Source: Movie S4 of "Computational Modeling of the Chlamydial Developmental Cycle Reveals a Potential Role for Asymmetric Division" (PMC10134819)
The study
The authors put pairs of fluorescent promoter reporters into C. trachomatis serovar L2, an intracellular bacterium that grows inside a host-cell vacuole (the inclusion), to follow its cell forms: reticulate body (RB, replicating), intermediate body (IB) and elementary body (EB, infectious). They compare the imaging with computer models.

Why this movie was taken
To follow individual IBs in a single inclusion. Cos-7 cells were infected with strain L2-BMALVA; no inhibitor is mentioned. Green: hctAprom-mNG(LVA), the IB reporter, a green protein with a degradation tag (fluorescent half-life about 30 min). Red: hctBprom-mKate2, the EB reporter, without that tag, also used to find the inclusion and monitor development. RBs have no marker of their own here. Left panel: green only; right panel: green and red merged. Live epifluorescence, 40x objective, one image every 15 min, 24 to 60 h post-infection (hpi, printed). The file has more frames than time points, so some repeat. No scale bar is visible in the frames supplied.

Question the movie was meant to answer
How do individual hctAprom-mNG(LVA)-positive cells behave over time within one inclusion?

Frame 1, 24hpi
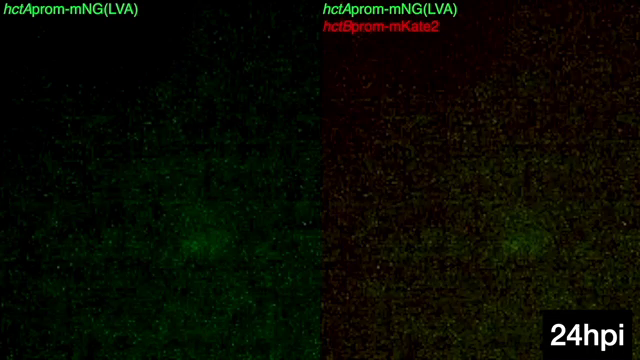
Inside a Cos-7 cell, *Chlamydia trachomatis* lives in a membrane-bound inclusion, fed by host nutrients. From earlier work, an infecting EB enters, converts to an RB and divides repeatedly; later, some progeny leave the replicating pool, become IBs and mature into non-dividing, infectious EBs. HctA and HctB are histone-like proteins that help compact the chromosome during this conversion, *hctA* turning on in IBs and *hctB* late, as EBs form.

The two reporters read these steps differently. Because the LVA tag sends mNG to bacterial proteases, its signal should track recent *hctA* promoter activity, fading within hours once the promoter shuts off. The untagged mKate2 should persist and accumulate in maturing cells. The movie can therefore test whether an IB lights up once and fades as it matures, or stays on, or divides.

At 24 hpi the inclusion seems to be just starting IB production: one small, weak, diffuse patch of *hctA* reporter stands slightly above background, with no individual bacteria resolved. No *hctB* reporter is distinguishable there, so EB maturation is not yet detectable. The inclusion probably holds mostly RBs, which are unmarked here. With signal this faint, host autofluorescence could contribute; discrete bright cells appearing at this site would support IB formation.

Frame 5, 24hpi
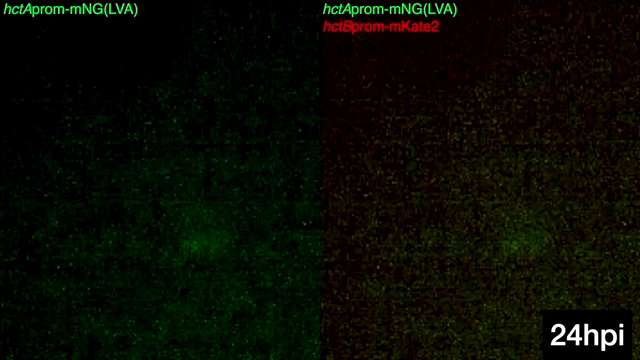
The inclusion shows no detectable developmental step here: the faint, diffuse patch of *hctA* reporter keeps the same place, extent and brightness, no individual IB stands out from it, and *hctB* reporter is still not distinguishable from background. The clock still reads 24 hpi and these frames may repeat a single time point, so the steadiness cannot tell us whether the *hctA* promoter is holding a low, constant output, with new mNG(LVA) balancing its degradation, or whether the patch is host autofluorescence. It also says nothing about the RBs, which could be dividing unseen because they carry no marker.

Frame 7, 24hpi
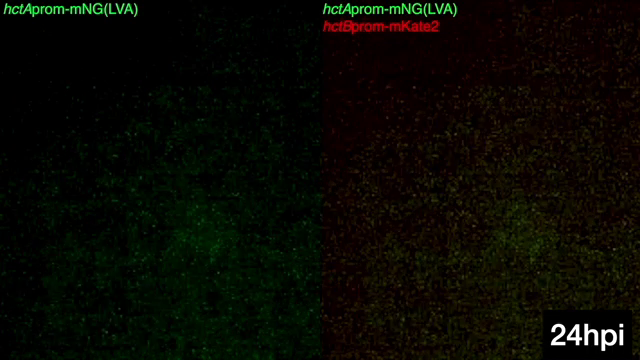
The inclusion still shows no resolvable IB or EB. The patch of *hctA* reporter looks slightly weaker and more spread out than before, but the difference is no larger than the noise in so dim a signal, so I would not read it as the promoter shutting off. The background grain has changed, so this is probably a new time point within the same printed hour. One 15-min step is half the reporter's fluorescent half-life, so a complete stop in mNG(LVA) synthesis would leave about 70% of the signal, a drop hard to detect here.

A weak haze also extends well beyond the patch, which makes host-cell autofluorescence or out-of-focus light a more serious alternative to early *hctA* expression. The haze, however, loses about a quarter of its strength across this step while the patch loses only about a tenth, a first hint that the two have different sources.

The *hctB* reporter shows only a trace at the patch, slightly above the surroundings and slightly more than at the first time point. Autofluorescence could still account for so little, so EB maturation is not established. RBs may be dividing unseen.

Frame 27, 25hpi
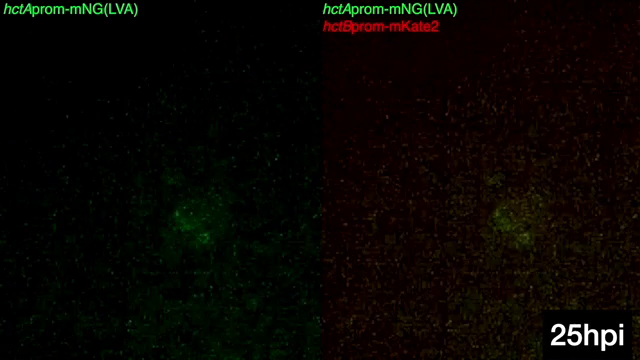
A few bacteria in the inclusion now appear to be switching on the *hctA* promoter, so the first IBs are probably forming. The diffuse reporter signal held through the rest of 24 hpi, then gained brighter spots during 25 hpi. It now has at least two foci along one side of a rounded, dimmer area that is probably the inclusion. With a fluorescent half-life of about 30 min, mNG(LVA) can brighten like this only if new synthesis outpaces its degradation.

The surrounding haze fell to less than half before the foci appeared, while the inclusion kept its signal, which makes host autofluorescence, the alternative I raised earlier, a poor explanation for them. A focus shift could sharpen the spots, but would not easily explain brightening at only a few sites. This patchiness suggests that bacteria sharing one inclusion convert asynchronously, while the dimmer remainder may be unmarked RBs. Each focus could be one IB or several close together.

*hctB* reporter is building up as well: a faint, diffuse excess over the inclusion grows steadily, more than doubling while the *hctA* signal rises by about half. Bleed-through would keep the two in proportion, so some cells have probably begun maturing toward EBs. This fits earlier live imaging, in which the *hctB* promoter came on at about 22 hpi and its signal then rose linearly (PMC7567582, with cycloheximide). Those cells are probably older IBs that were never resolved here, since these foci have only just appeared.

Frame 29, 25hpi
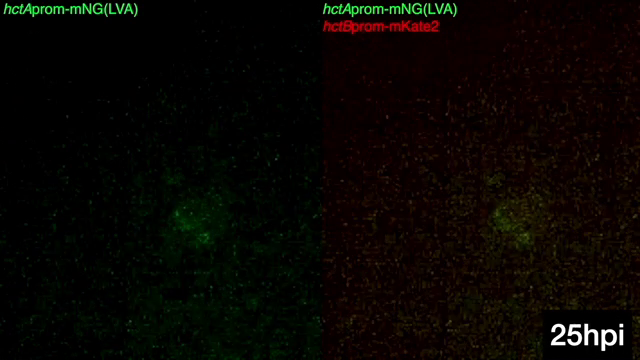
The inclusion keeps its first probable IBs and shows no clear new step. The two main foci of *hctA* reporter stay at the same places along the same side of the inclusion, with the rest still dim. The focus at one end looks slightly more distinct, but the difference is close to the noise, so I would not count it as new promoter activity or as a division.

The clock still reads 25 hpi and much of the background grain is unchanged, so this may be largely a repeat of one time point. The foci's persistence therefore cannot yet show that *hctA* transcription is sustained; for that, they would need to outlast several 30-min half-lives of mNG(LVA).

The faint, diffuse *hctB* signal over the inclusion is also unchanged. It is not concentrated at the foci enough to say whether either of them has started maturing toward the EB, which fits IBs at an early stage while cells elsewhere supply the diffuse mKate2.

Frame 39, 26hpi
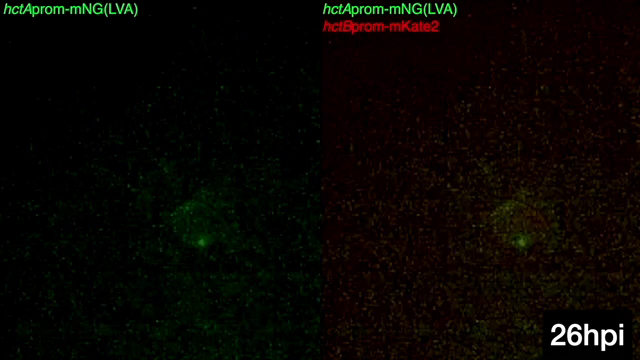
One bacterium, or a tight group of them, is now driving the *hctA* promoter harder than its neighbours. The focus at one end of the inclusion became brighter and more compact over successive time points, so mNG(LVA) synthesis there still exceeds its degradation. This is the clearest IB candidate so far. Its place at the inclusion's edge would fit an origin among RBs that contact the inclusion membrane; loss of that contact has been proposed as a signal for conversion, though not shown (discussed in PMC5752669).

The other main focus has weakened into a faint, patchy arc along the edge. Its promoter may have slowed, since shut-off would halve the signal in about 30 min, but those bacteria could equally have shifted or left the focal plane. The opposite trends fit asynchronous conversion.

The diffuse *hctB* signal over the inclusion keeps rising slowly, now well above the surroundings, while the *hctA* signal of the inclusion as a whole does not. Some cells are therefore probably maturing, though none is resolved. No division is resolved.

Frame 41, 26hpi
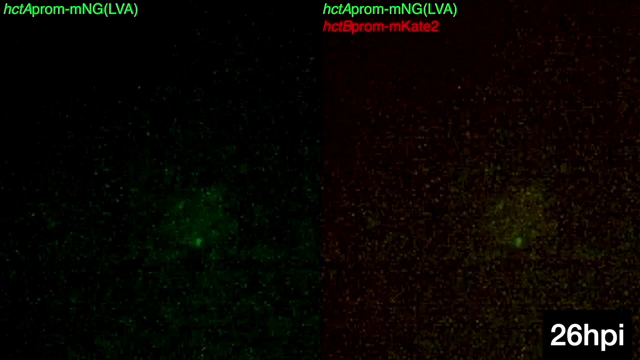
The leading IB candidate keeps its *hctA* promoter on while weaker expression spreads over other parts of the inclusion. Its focus stays at the same edge and about as bright, so mNG(LVA) synthesis still roughly balances degradation. The changed pattern elsewhere suggests a new time point, but one 15-min step is too short to show long-lasting expression.

The faint arc has given way to two dim patches on the opposite side and a more even haze across the interior. More bacteria may be starting *hctA* expression, but bacteria moving within the inclusion or a small focus change could redistribute the signal just as well, and the patches are barely above noise.

The diffuse *hctB* signal persists over the inclusion at about the same level, so the faint interior signal is not a single-image artefact. It remains spread out, and no mKate2-rich cell stands out. No IB visibly divides.

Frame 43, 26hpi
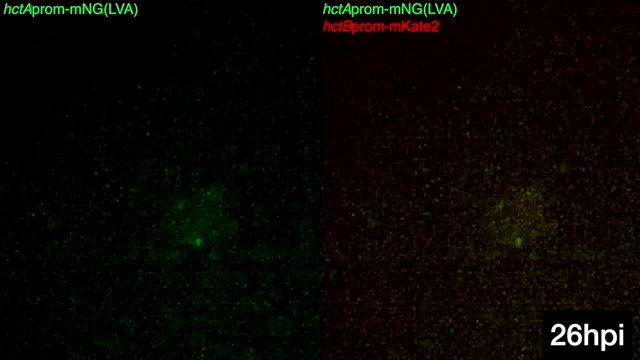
The inclusion shows no new developmental step. The leading IB candidate holds the same edge position and *hctA* reporter level, and the dim patches on the opposite side and the interior haze are unchanged. Because even the background grain is nearly identical, this is most likely the same time point repeated, so the match says nothing about how long the *hctA* promoter stays on. Nor does it confirm that the dim patches are new IBs, since they have not yet persisted through an independent image.

The diffuse *hctB* signal over the inclusion is unchanged too. *hctA* reporter dominates at the IB candidate, and any mKate2 of its own is too weak to separate from the signal around it, which fits a cell early in conversion. No division is visible in the candidate, and any RB growth around it would go unmarked.

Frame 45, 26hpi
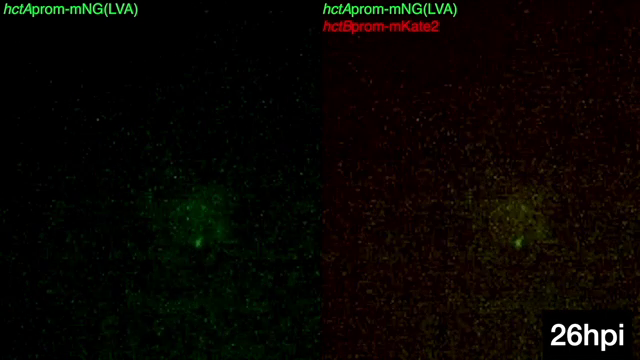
The leading IB candidate is still driving the *hctA* promoter. The background grain has changed, so this is probably a new time point, and the focus holds its place at the inclusion's edge and is at least as bright as before. Its mNG(LVA) is therefore still being replaced as it is degraded. A shut-off a full 15-min step earlier should have cost about 30% of the signal.

The focus now looks slightly elongated rather than round. Two adjoining bacteria, a turned or shifted cell, or noise could each explain this, so I would not call it division.

The two dim patches on the opposite side have broken into weaker specks, while a diffuse glow has appeared along a flank nearer the focus. This weakens my suggestion that those patches were new IBs. Faint *hctA* expression, moving bacteria or out-of-focus cells remain possible sources.

The diffuse *hctB* signal rises slightly over the whole inclusion, so maturation is probably continuing among cells that are not resolved. The candidate itself shows no mKate2 that can be told apart from this, so its own step toward the EB remains undetected.

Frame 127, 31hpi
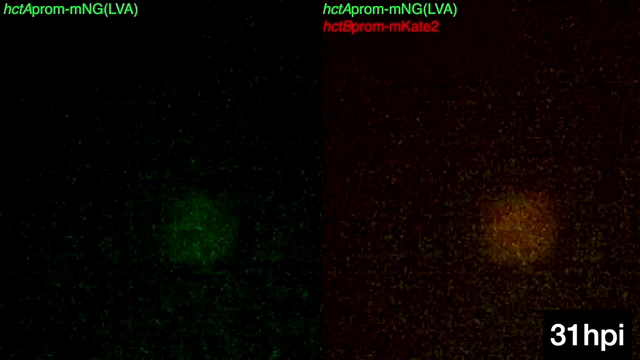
Two more bacteria, or tight groups, switch on *hctA* late in 26 hpi, so the inclusion briefly holds three IB candidates. The leading one dims to about half but keeps its edge site into 27 hpi, while a second lights up deeper in the inclusion and a third on another flank. All three hold for two time points; at the next, the leading focus is undetectable and the others are faint traces. Shut-off alone should leave about 70% after 15 min, so movement or a focus change must contribute to the leading focus's loss, and the fates of all three are unknown. No focus is seen splitting.

EB formation meanwhile proceeds steadily. *hctB* reporter, already faintly present at 26 hpi, more than triples by 31 hpi until it dominates the merged signal, while the *hctA* glow rises by only about a sixth, so bleed-through explains this poorly. Stable mKate2 accumulates as cells mature, whereas mNG(LVA) must be replaced constantly, so its persistent glow suggests that new IBs keep forming while older ones move on. The two reporters rise over overlapping hours, so the inclusion as a whole shows no clean delay between *hctA* and *hctB*.

After 27 hpi both form a smooth, rounded, slightly larger glow, probably from crowded or out-of-focus bacteria in a growing inclusion, so individual IBs cannot be followed.

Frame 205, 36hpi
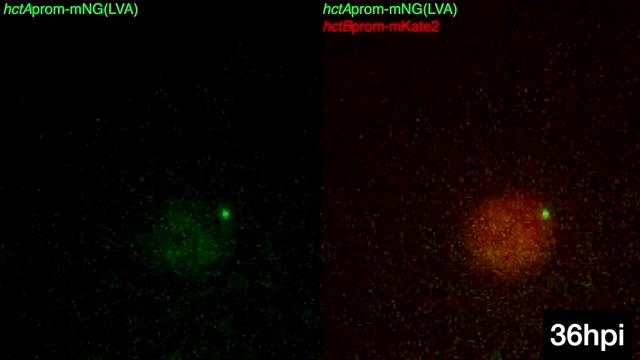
One bacterium, or a tight group, at the inclusion's edge is now driving the *hctA* promoter far above the rest. Its compact focus first appears in the last image of 35 hpi, is undetectable one image earlier, and nearly doubles in the next, making it the strongest IB candidate so far. A rapid rise in mNG(LVA) synthesis could explain this, but so could an already active cell moving into focus. The yellowish tint at its centre may be mKate2 in the cell or from the inclusion around it, so *hctB* status is open.

EB formation meanwhile continues gradually: *hctB* reporter intensifies by about half across a slightly enlarged inclusion while the diffuse *hctA* glow stays flat. Stable mKate2 can build up as cells mature, whereas mNG(LVA) shows only recent expression. The focus stands out so sharply that the glow need not come from many strong IBs; weak expression or out-of-focus cells could produce it, so my earlier inference of continual IB formation is less secure. No division is visible.

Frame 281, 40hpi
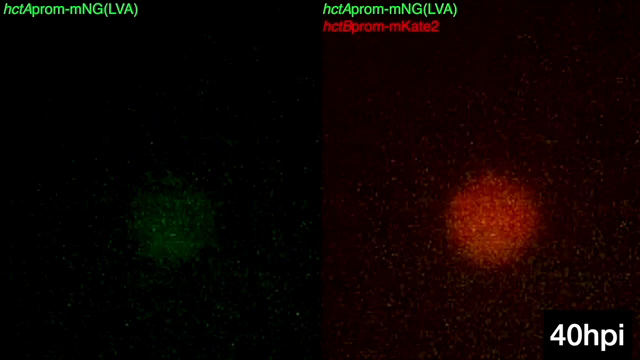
The strong IB candidate loses its *hctA* signal gradually. From its peak at the start of 36 hpi the focus falls to about a third over 75 min, still visible through 37 hpi, and is gone by 38 hpi. The whole episode lasts roughly one and a half to two hours. Complete shut-off, with a 30-min half-life, would leave only about 18% after 75 min, so synthesis probably tapered rather than stopped at once. While fading, the focus also shifts about 40 degrees round the inclusion's edge, so rotation or movement out of focus may shape the decline. No daughter focus appears to suggest division, and no mKate2-rich cell marks the site, so its maturation is unproven.

A second, much dimmer *hctA* focus shows on the opposite edge as the first disappears and fades within about half an hour, probably another IB passing through expression or focus.

The inclusion meanwhile keeps accumulating *hctB* reporter, gradually through 40 hpi, while the diffuse *hctA* glow becomes slightly weaker. Mature cells, probably EBs, retain stable mKate2, so it builds up even if few cells convert at once. The glow's failure to rise with mKate2 argues against bleed-through as its main source. No new bright IB is resolved after 37 hpi.

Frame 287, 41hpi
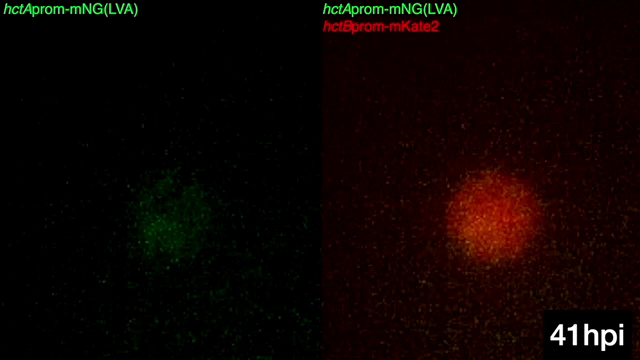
The inclusion makes no clear developmental step across this change, which is probably a single 15-min time point. The *hctA* glow looks weaker and patchier, with a dim gap inside and the remainder strongest toward one flank, where the merge also keeps its most mixed tint. That could mean that recent *hctA* expression is now confined to fewer bacteria, because mNG(LVA) loses about 30% of its signal in 15 min wherever synthesis stops. Moving bacteria, a small focus shift or noise in so faint a signal could produce the same pattern, so it needs to persist before I would read it as promoter shut-off.

The *hctB* reporter stays about as bright, over an inclusion of the same size. Stable mKate2 would be retained in maturing cells and EBs whatever *hctA* does, so this steadiness does not show that EB formation has paused. The brighter flank contains no compact IB focus, and no division is resolved.

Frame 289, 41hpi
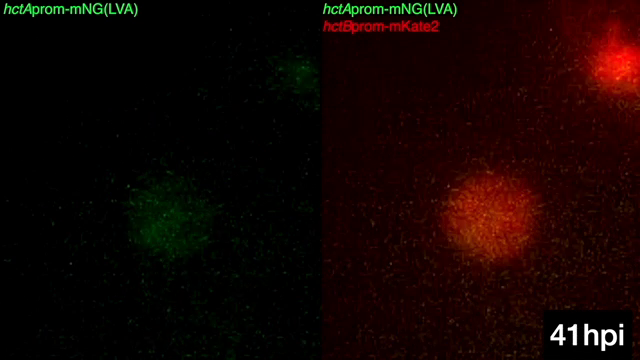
A second body of *Chlamydia*, rich in *hctB* reporter, has entered the field beyond the tracked inclusion. It was absent one image earlier and is already brighter in mKate2 than the inclusion. A stable protein that took hours to build up here could not accumulate so fast, so these bacteria almost certainly arrived already mature. The source is probably a neighbouring infected cell that moved or rounded up, or a detached cell or released inclusion drifting past; no lysis or exit is visible.

The newcomer carries only weak *hctA* reporter, as expected if EBs dominate and few cells are still IBs. It has more mKate2 than the tracked inclusion but no more mNG(LVA), further evidence that the inclusion's *hctA* glow is not mainly bleed-through.

In the tracked inclusion, that glow recovers a little, partly filling the dim gap, but the same flank stays clearly the strongest, by about a third to two-thirds over the other sides. A bias that survives an independent image is unlikely to be noise, so recent *hctA* expression, or the cells in focus, is probably concentrated there. No individual IB is resolved.

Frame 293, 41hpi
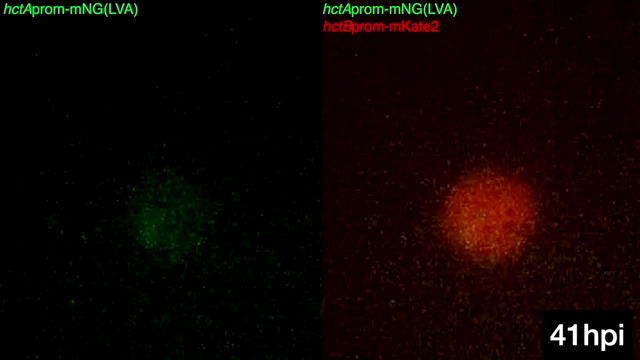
The mKate2-rich body beyond the tracked inclusion has left the field as abruptly as it came, with no remnant at its site. Mature bacteria cannot shed a stable protein that fast, and bleaching should have dimmed the tracked inclusion too, so the whole body most likely moved away. A visit of about one 15-min time point favours a detached infected cell or a released inclusion drifting past, so my suggestion of an attached neighbour moving or rounding up now looks less likely. Lysis with rapid dispersal is possible, but no scattered bacteria are visible.

The tracked inclusion stays in place and keeps its *hctB* reporter, so this departure was not an exit of its own EBs. Its *hctA* glow is slightly weaker overall and still leans toward the same flank, now for a third consecutive time point. This is about one half-life of mNG(LVA), so expression there is probably being sustained, although a cluster of cells lying in focus on that side would look the same. No bright IB focus or division is resolved.

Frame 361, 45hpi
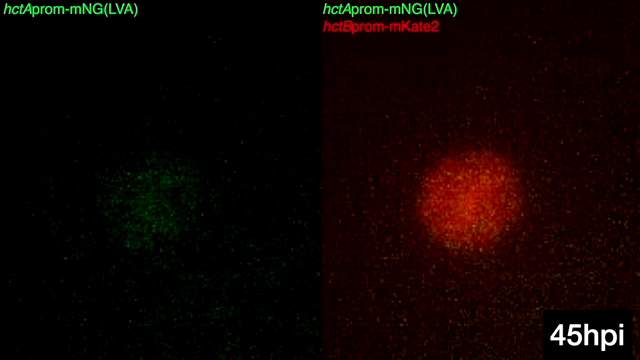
The inclusion keeps accumulating *hctB* reporter while recent *hctA* expression stays low. Over these four hours the mKate2 signal deepens modestly and gradually, so maturing cells are probably still adding to the EB pool, and the inclusion may be slightly larger. Its shift within the field, with both reporters moving together, probably reflects movement of the host cell.

The diffuse *hctA* glow becomes somewhat weaker and grainier but does not vanish. Four hours is about eight half-lives of mNG(LVA), so less than 1% of the protein made by 41 hpi should still fluoresce. Whatever part of the glow is reporter must therefore be newly made, probably by scattered or out-of-focus IBs. Autofluorescence could supply the rest, but bleed-through should have risen with mKate2.

No compact IB focus appears, so nothing here follows an individual cell's fate or shows a division. The mKate2-rich visitor does not return, which fits a passing body.

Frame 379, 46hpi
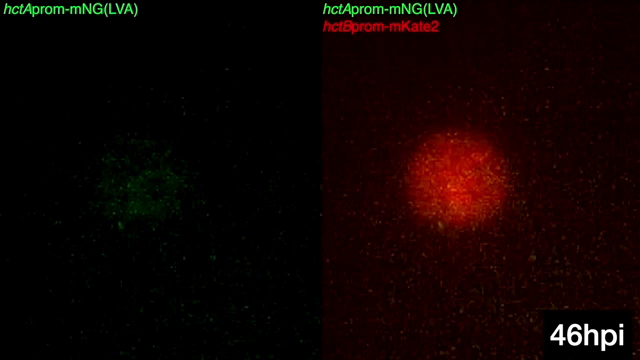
The inclusion stays in its EB-accumulating state, and no IB switches on convincingly. Its *hctB* reporter is as strong as before, or marginally stronger, over an inclusion of unchanged size. Any further EB maturation in this hour is therefore too small to separate from mKate2 already stored in mature cells. Both reporters drift together, slowly and in one direction, so the host cell is probably still moving.

The *hctA* glow is slightly weaker and its patches rearrange from image to image. About an hour is two half-lives of mNG(LVA), so a complete stop in synthesis would leave roughly a quarter of the signal. The small loss fits continuing low-level expression, though autofluorescence could supply part of the glow.

A tiny speck of *hctA* reporter now sits at the inclusion's edge, on a flank where the glow was already a little stronger one image earlier. It could be an IB starting expression, but it barely exceeds the noise and must brighten or persist to count. No division is resolved.

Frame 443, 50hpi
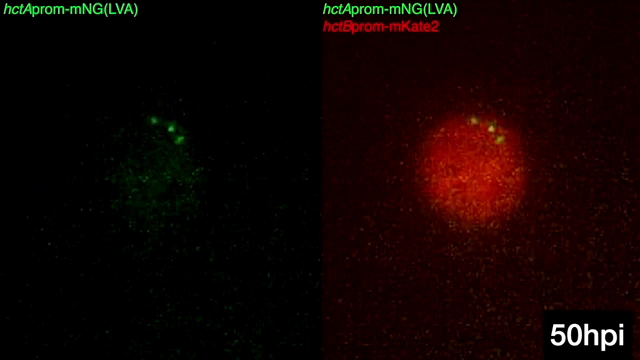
At least one IB is now driving *hctA* strongly at the inclusion's edge, and by 50 hpi three bright foci sit in a short arc there. The speck I doubted at 46 hpi was probably its start: a focus lies farther round the same edge at 47 hpi, then brightens and continues in mostly one direction. This fits inclusion or host-cell rotation carrying one cell along, though successive IBs lighting up could mimic it. If it is one cell, its signal outlasts about six half-lives of mNG(LVA), so synthesis is sustained, unlike in the brief 36 hpi focus.

A faint second focus appears ahead of the first at 49 hpi, and the third is evident by 50 hpi. Neighbouring bacteria switching on, perhaps sister progeny of local RBs, would explain this; no focus is seen splitting, but division between images or cells entering focus remain possible.

The EB pool keeps its *hctB* reporter in a perhaps slightly larger inclusion. The foci's mixed tint could be their own mKate2 or EBs behind them.

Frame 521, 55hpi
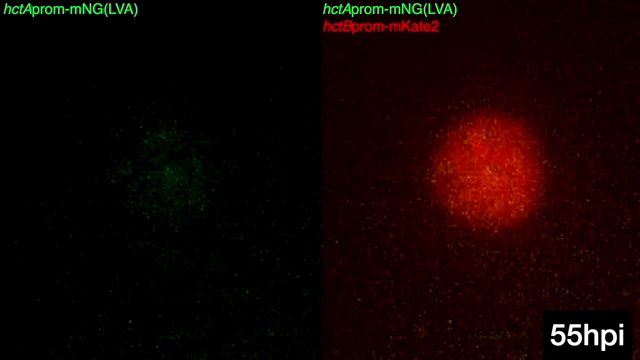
The late IBs wind down their *hctA* episode, and by 55 hpi only a faint trace of one remains. The three foci persist at 51 hpi, two of them nearly merged at times, and two remain through 52 and 53 hpi. The survivors then reverse: having travelled one way round the edge, both swing back the other way by about 70 degrees or more, supporting a rocking or rotating inclusion or host cell, though their spacing also widens and then narrows.

Both stay bright through most of 53 hpi, then fall to roughly a third to a half over the next hour. One is lost by 55 hpi and the other is barely above noise. Complete promoter shut-off would leave about 18% after 75 min, so the fade is somewhat slower than that and fits tapering synthesis. One of them halves within a single 15-min step, faster than decay allows, so focus or movement contributes. Fading close together could reflect neighbours converting in step, but also this shared motion. The number of foci never rises as they fade, so these IBs show no sign of dividing.

At 54 hpi the remnants look richer in *hctB* reporter, as expected of maturing cells, but surrounding EBs could supply that signal. The EB pool stays bright, perhaps slightly brighter, with little change in inclusion size.

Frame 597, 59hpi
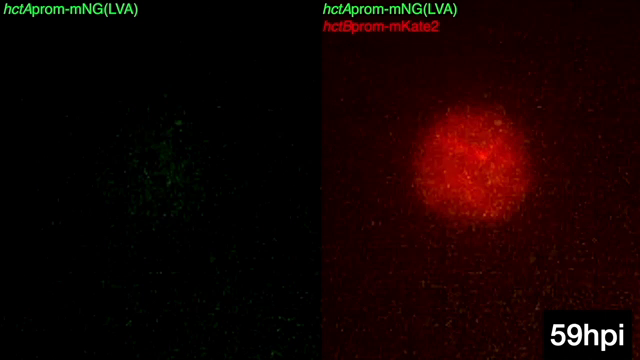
The inclusion persists as an intact store of mature, probably EB-rich bacteria, with little new IB formation. Its *hctB* reporter stays strong over an inclusion of nearly unchanged size, so there is no sign of lysis or exit. The diffuse *hctA* glow gradually weakens; since mKate2 does not fall with it, bleed-through is again unlikely. Fewer RBs may be entering conversion, perhaps as the RB pool or host nutrients run down, but RBs are unmarked and this is a guess. Autofluorescence could supply part of what remains.

A faint *hctA* focus continues at the edge through 55 and into 56 hpi, close to where the last surviving IB lay and drifting on in the same direction. It is probably that same cell, still making a little mNG(LVA), and it is then lost without brightening. Another speck sits at the edge at 59 hpi.

A compact *hctB*-rich spot inside the inclusion at 59 hpi has no matching *hctA* focus, as expected of mature cells. One image earlier a dim *hctA* patch lay almost at this site, so an IB losing mNG(LVA) while rich in mKate2 is conceivable. The change within 15 min is too fast for decay, however, so cells moving into and out of focus explain it better. No division is resolved.

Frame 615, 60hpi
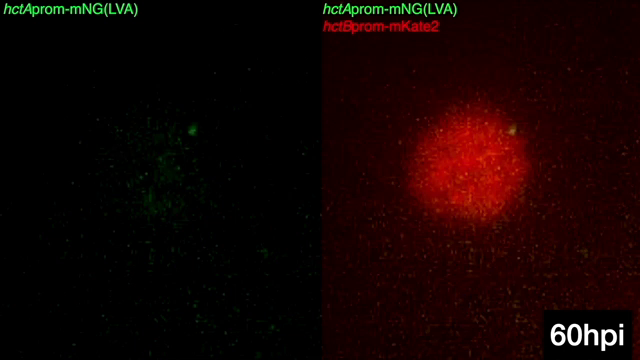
At least one bacterium is probably still expressing *hctA* at 60 hpi, so conversion has not stopped completely. One compact *hctA* focus is evident in each distinct image, but at a different place: low on one flank, just farther out there, across at the opposite upper edge, then near its 59 hpi site and brighter.

Promoter shut-off cannot clear a site in 15 min, since about 70% of the mNG(LVA) should remain. The bacteria must therefore be moving or leaving focus. One IB carried around by rotation would fit, as would different IBs passing through focus; the jumps are too large to tell. This also makes earlier focus losses less secure as evidence of shut-off.

The *hctB*-rich spot vanishes too, probably by movement, since mKate2 is stable. The EB pool and inclusion size hold steady, without sign of lysis, and no IB visibly divides.

